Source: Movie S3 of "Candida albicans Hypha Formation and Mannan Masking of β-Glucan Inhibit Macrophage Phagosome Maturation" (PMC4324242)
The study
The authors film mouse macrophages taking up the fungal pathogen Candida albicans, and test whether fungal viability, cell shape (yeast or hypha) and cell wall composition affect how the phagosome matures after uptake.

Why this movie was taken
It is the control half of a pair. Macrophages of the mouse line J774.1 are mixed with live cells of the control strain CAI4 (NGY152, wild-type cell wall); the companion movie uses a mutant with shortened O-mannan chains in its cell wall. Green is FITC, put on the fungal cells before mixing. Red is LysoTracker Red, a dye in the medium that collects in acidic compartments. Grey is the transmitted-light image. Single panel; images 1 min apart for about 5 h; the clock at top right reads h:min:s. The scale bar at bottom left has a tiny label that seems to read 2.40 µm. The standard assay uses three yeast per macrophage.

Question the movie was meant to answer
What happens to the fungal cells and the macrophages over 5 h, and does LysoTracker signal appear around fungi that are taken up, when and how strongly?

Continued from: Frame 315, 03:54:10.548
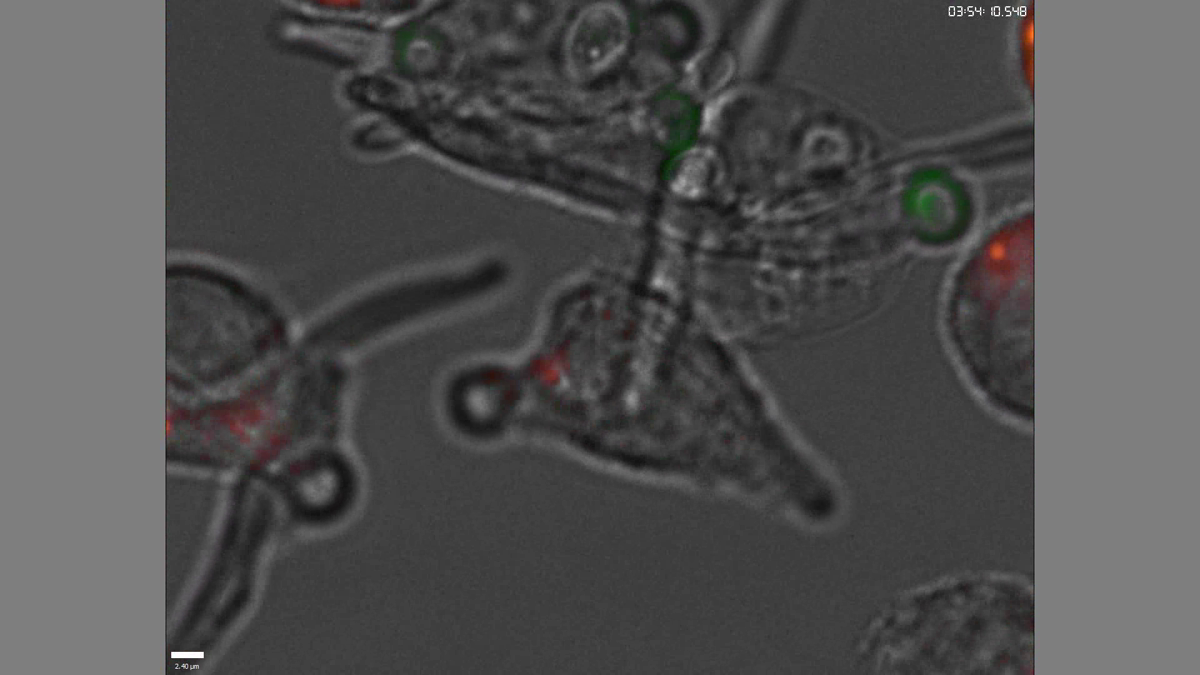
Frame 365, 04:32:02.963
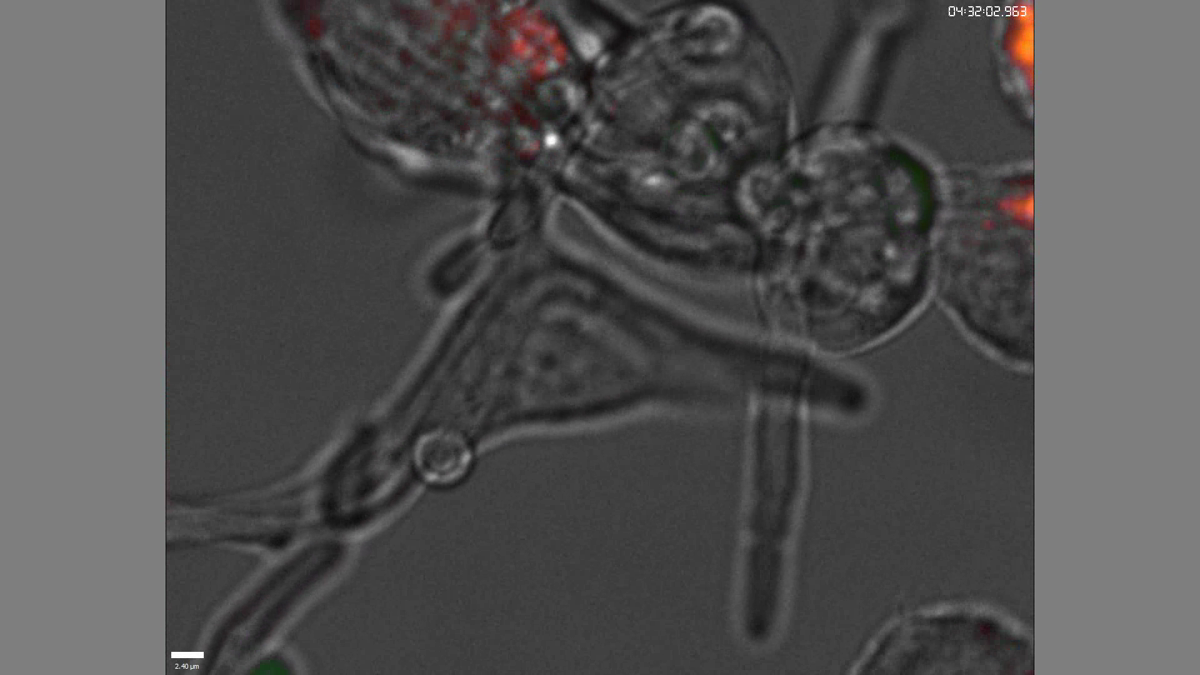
The hyphae keep growing as the lower macrophage probably fails. Its LysoTracker signal fades from 4:00 and is gone by 4:13, while neighbouring macrophages stay bright. A minute later FITC appears around its round bulge, which never had a complete acidic ring. This shows the bulge is an FITC-labelled yeast, probably the lone yeast, and again pairs lost acidity with returning FITC, although the yeast also comes into sharper focus. The cell remains a flat triangle drawn along the hyphae with its nucleus unusually plain, which fits death better than dye loss.

The hypha that overlapped this cell passes beyond it by 4:00 and reaches roughly 10 µm farther by 4:24, then stalls to 4:32. Advance and stall in turn suggest that sliding of the filament adds to tip growth. A faint cross-line suggests a septum, as expected in a true hypha.

A LysoTracker-rich macrophage moves in by 4:07 and presses against the failed cells. Its signal later concentrates toward their hyphal junction but rings no fungus.

The upper remnant rounds up between 4:13 and 4:32 without regaining LysoTracker. A collapsing dead cell is likely, but live contraction is possible.

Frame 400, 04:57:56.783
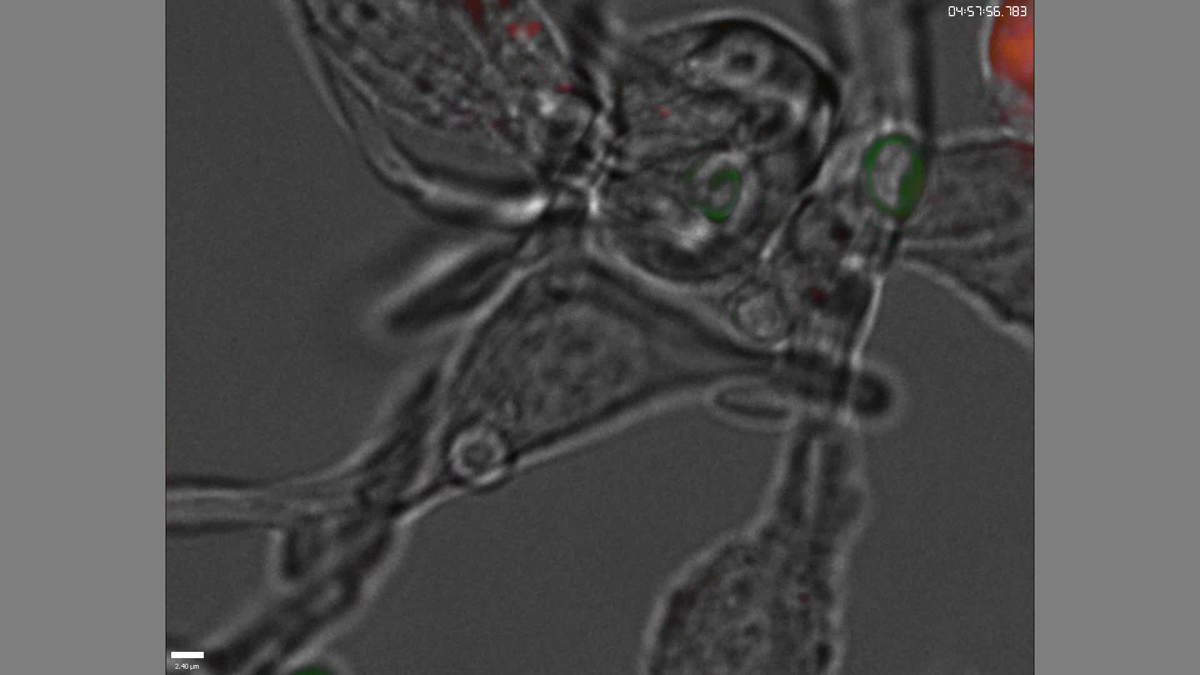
The hyphae keep extending as a fresh macrophage tries to cover one. The filament below the upper remnant gains about 2 µm by 4:36, then passes the field edge. A LysoTracker-positive macrophage appears there by 4:41 and, by 4:49, has drawn itself along the hypha in a narrow sleeve, probably through receptor binding and actin-driven spreading. Its acidic signal lies in the cell body, not along the fungus. In other work, unsealed phagosomes around hyphae never concentrated an acid-seeking dye (PMC5897098), so an open sleeve would explain this. The signal is nearly gone by 4:58, but neighbouring cells dim too, so focus or bleaching may contribute.

The upper remnant stays compact until about 4:45, then by 4:49 collapses into a ragged sheet with round, bleb-like bodies, exposing its yeast's FITC-labelled wall. This favours a failing cell over live contraction, though faint LysoTracker flecks leave re-spreading possible. The large macrophage's FITC-rimmed yeast also lacks acidic signal.

Over five hours, acidic signal closed around some ingested yeast but did not last around any that could be followed, and hyphal growth outlasted it.

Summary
Macrophages bind *Candida* wall sugars, enclose the fungus and deliver lysosomes, while yeast can become hyphae that outgrow the enclosing membrane. For about 48 minutes, yeast and macrophages made mostly brief contacts without uptake in view (0:14, 0:24). A macrophage at the field edge then covered a yeast by 0:51, the upper one engulfed the oval yeast at 1:00–1:02, and the large one took in another at 1:18–1:21. Germ tubes appeared from about 0:43 to 1:00, and their unlabelled wall showed growth after FITC staining.

The upper macrophage took in two chain yeast by 1:56, and the lower one covered the lone yeast by 1:38. FITC was lost after uptake as acidic organelles gathered. A hypha projected from the large macrophage by 1:54. The sequence then reversed: the upper macrophage lost all LysoTracker at 2:40 and collapsed by 2:58, the large one lost most by 2:52, and the lower one by 4:13, with FITC returning to yeast in or against them. These changes point to failed acidification and probable death, though the upper remnant later rounded up. One hypha extended at roughly 0.13–0.15 µm per minute, and newly arrived macrophages failed to contain the filaments.

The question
The movie answers largely for this field. Many fungi germinated and outgrew the macrophages (2:02 versus 4:57). LysoTracker did appear around ingested fungi, often within minutes: beside the large cell's yeast at 1:18, nearly around it at 1:27, and around 90–100% of a chain yeast from 1:54, two minutes after it entered. That rim stayed patchy until 2:39 and vanished by 2:40. Others were one-sided, including the oval yeast and the lower cell's bulge. FITC of the oval yeast disappeared within a minute at 1:03 while outside yeast kept theirs, which suggests fast acidification before a LysoTracker ring was visible. Focus shifted and the display cannot give pH. One field cannot give population maturation rates. In the O-mannan mutant movie few fungi are in view and macrophages keep LysoTracker for five hours, so dye loss alone is unlikely here, but the strains cannot be compared from it.

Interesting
1. All the uptakes seen came after about 0:43, when germ tubes were appearing, following many failed yeast contacts. Germination may expose ligands or release cues, but macrophage settling and time could explain it equally. Confidence is low. Compare germination-blocked live yeast with wild type, tracking contacts and uptake.

2. FITC and LysoTracker changed in opposite directions both at uptake (1:52–1:54) and at failure (2:39–2:40; lower cell at 4:13–4:14). In RAW cells, hyphal expansion tears the phagosome and neutralises it (PMC6134096); here LysoTracker left the whole upper cell at once, so wider lysosome failure or cell lysis may have come with the tear. Confidence is moderate for lost acidity, low for cause. Use ratiometric pH dye on the wall, galectin-3 and propidium iodide together; a hyphal-defective or candidalysin-null strain would separate stretching from toxin.

3. A fresh macrophage drew itself into a narrow sleeve along a hypha by 4:49, with acidic signal confined to its body. Unsealed phagosomes around hyphae do not concentrate acid-seeking dye in other work (PMC5897098). Confidence is moderate for the shape, low for the mechanism. Image actin, LAMP1 and an outside-only fungal stain in three dimensions.

